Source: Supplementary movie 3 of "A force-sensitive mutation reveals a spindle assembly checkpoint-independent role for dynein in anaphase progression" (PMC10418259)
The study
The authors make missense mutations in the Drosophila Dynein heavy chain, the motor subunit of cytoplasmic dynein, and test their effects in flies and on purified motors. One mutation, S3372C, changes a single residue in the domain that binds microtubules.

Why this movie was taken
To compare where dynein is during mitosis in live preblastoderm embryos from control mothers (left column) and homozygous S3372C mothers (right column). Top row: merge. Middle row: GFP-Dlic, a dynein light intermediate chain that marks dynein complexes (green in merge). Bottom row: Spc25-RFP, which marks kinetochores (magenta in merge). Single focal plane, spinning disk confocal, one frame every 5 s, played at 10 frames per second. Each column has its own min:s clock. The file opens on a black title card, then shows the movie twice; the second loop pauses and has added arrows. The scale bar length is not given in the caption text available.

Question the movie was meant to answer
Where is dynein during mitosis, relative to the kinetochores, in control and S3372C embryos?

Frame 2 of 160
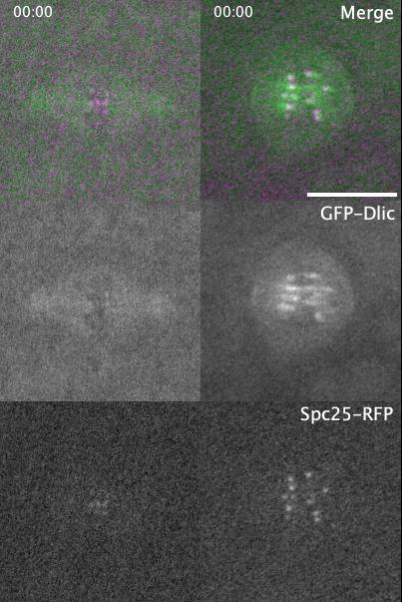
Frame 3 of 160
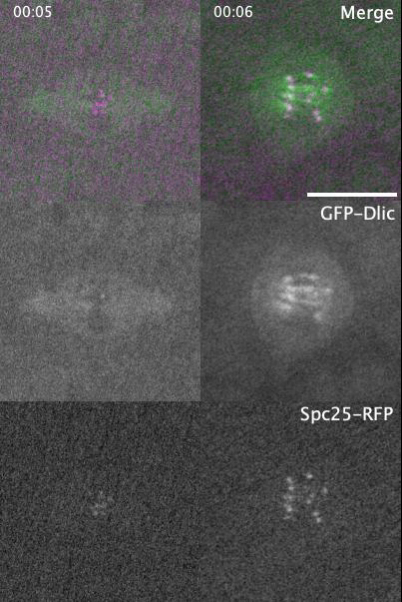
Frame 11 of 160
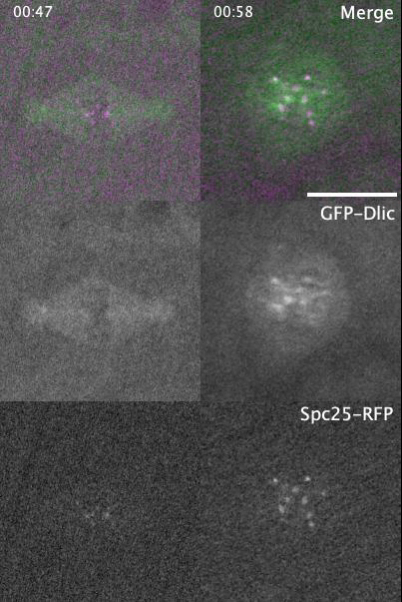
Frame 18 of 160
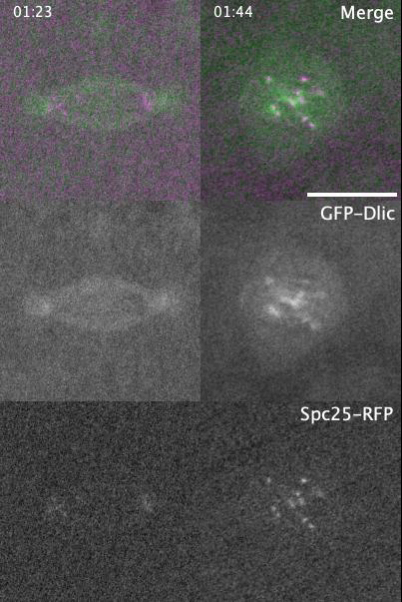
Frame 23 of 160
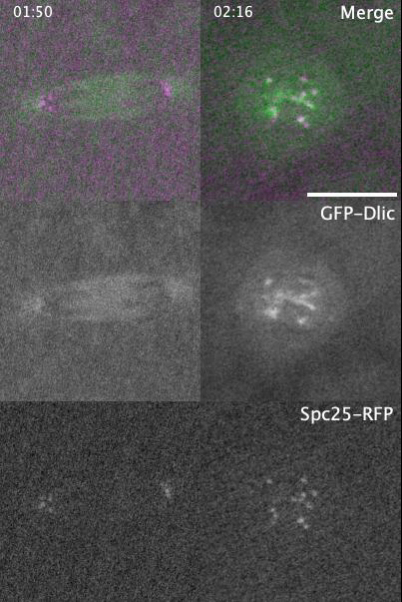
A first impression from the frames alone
The brightest mutant dynein streaks span the space between facing kinetochores rather than running from kinetochores to poles. Frames: in ordered phases (0:00-0:32, 2:36-3:41 and around 6:04) GFP-Dlic forms several parallel axial bars crossing between the Spc25 columns, like ladder rungs, with little comparable signal outside the columns. If the columns are sisters, motors stalled while streaming poleward should lie outside the pairs. Inference: dynein may decorate bridging microtubules between sister fibres, fibres passing alongside chromosomes, or stretched pericentromeric or kinetochore material carrying dynein and its recruiters; alternatively, the columns are not sister pairs. The background does not explain this placement.

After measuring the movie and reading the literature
Mutant dynein streaks lean poleward, not inward
In one arrested mutant fly spindle, dynein is brightest at the kinetochores and, just beside them, stronger on the pole side (about 74% of paired measurements) than in the gap between facing kinetochores, so the faint bars across the gap are not its main site.

First, the limits. This is one mutant spindle in one plane, without tubulin or DNA. The tests that would settle the cause, 3D imaging with tubulin, centromere and DNA markers, cannot be run on these files, and no other movie shows dynein with kinetochores.

The first reader saw ladder-like dynein bars between two kinetochore columns and thought them the brightest dynein, with little outside. The bars exist, but they are not the main site. The gap centre was brighter than both facing kinetochores in 0 of 32, 0 of 47 and 1 of 17 pair-frames in the three ordered phases. Close to the kinetochore, the pole side beat the gap side in about 205 of 277 pair-frames over the movie. This held for four background treatments, and a synthetic spindle with symmetric tails did not produce it. A centred ridge across the gap is clear at 0:00-0:32, off-line at 2:36-3:41 and missing near 6:04. In these phases the mid-gap contrast is no more than two overlapping tails would give.

Some measurements go the other way. Raw profiles are higher inward than outward beyond about 10 px, partly from central haze. Minimum-flank contrast showed more inward signal at 12 px. In the scrambled phase, 1:05-1:50, the poleward lean vanishes and inward signal at 12 px is higher, as a symmetric model also gives when spots crowd the middle.

The simplest reading is the authors' own: dynein accumulates at kinetochores and extends along neighbouring microtubules, and Fig 6A shows streaks on both sides of the spots. That the streaks lie on microtubules is inferred. Nothing measured requires bridging microtubules or stretched centromere material, although neither is excluded.

One part of the reader's doubt stands: whether facing spots are ordinary sister pairs. Columns are 3.1-3.7 um apart, whereas the paper's plotted mutant sister distances average about 0.94 um and reach about 2 um. In two episodes, spots met or changed column, and dynein leaned weakly toward motion (r=0.26, p=0.02, 23 tracks). Loose sisters breathing and separated chromatids crossing both fit. Stretched and separated sisters after long arrest are known in human cells (PMC3149067).

Verdict: bars confirmed in part; 'brightest' and 'little outside' not confirmed; the special inter-kinetochore interpretation is not supported; the dynein pattern is essentially in the source paper.

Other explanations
1. Inward bars are fibres of kinetochores attached to the far pole or moving across (about 20%). FOR: two spots 35 px (3.9 um) apart merge at frames 42-46 and are 28 px apart again by frame 54; another moves about 28 px from left to right column (2 such episodes followed). GFP leans toward motion (partial r=0.26, shuffle p=0.02, 23 tracks). This phase-dependent geometry could explain the inward signal in the scrambled phase. AGAINST: weak correlation, one spindle; bounce or crossing is undecided, since Spc25 brightness suggests crossing and GFP brightness suggests bouncing.
2. Dynein on bridging microtubules (about 5%). FOR: Jupiter bundles pass the chromosomes. AGAINST: no mid-gap excess in ordered phases. Needs tubulin with GFP-Dlic; not available.
3. Stretched pericentromere or kinetochore material (about 5%). FOR: wide gap, Rod bars. AGAINST: little Spc25 between spots. Needs a DNA or centromere marker; not available.
4. Overlapping or out-of-focus fibres projected into the gap (about 5%). FOR: ridge off the rung line at 2:36-3:41. Needs a z-stack; not available.
Gross channel shift, loop duplication and drift do not explain the pattern.

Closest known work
Nearest: PMC10418259 (opened, source) and PMC11215527 (opened in passages, journal version): same accumulation at kinetochores extending along neighbouring microtubules. Left over: only the inward/poleward split, in one spindle, and the wide, moving kinetochores.
PMC3149067 (opened in passages): prolonged metaphase arrest in human cells gives hyper-stretched sisters and uncoordinated cohesion loss, including with a Spindly mutant. Resembles the wide, moving kinetochores; different organism; no dynein bars in the passages read.
PMC4728446 (abstract only): bridging fibres link sister k-fibres; names PRC1 and EB3, not dynein.
PMC6224608 (abstract only): RZZ filaments expand unattached kinetochores.

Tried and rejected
Channel shift (peak at zero). Repeated frames (only the second loop). Drift (haze-centroid corrected; the motions persist). High-pass undershoot as the cause of the poleward lean: rejected with a symmetric synthetic spindle and four background treatments. Minimum-flank contrast is biased upward, so the lean rests on checks. Matched control profile: not obtained, Spc25 too dim for the detector in most sampled control frames. First motion script crashed, rerun in a check.

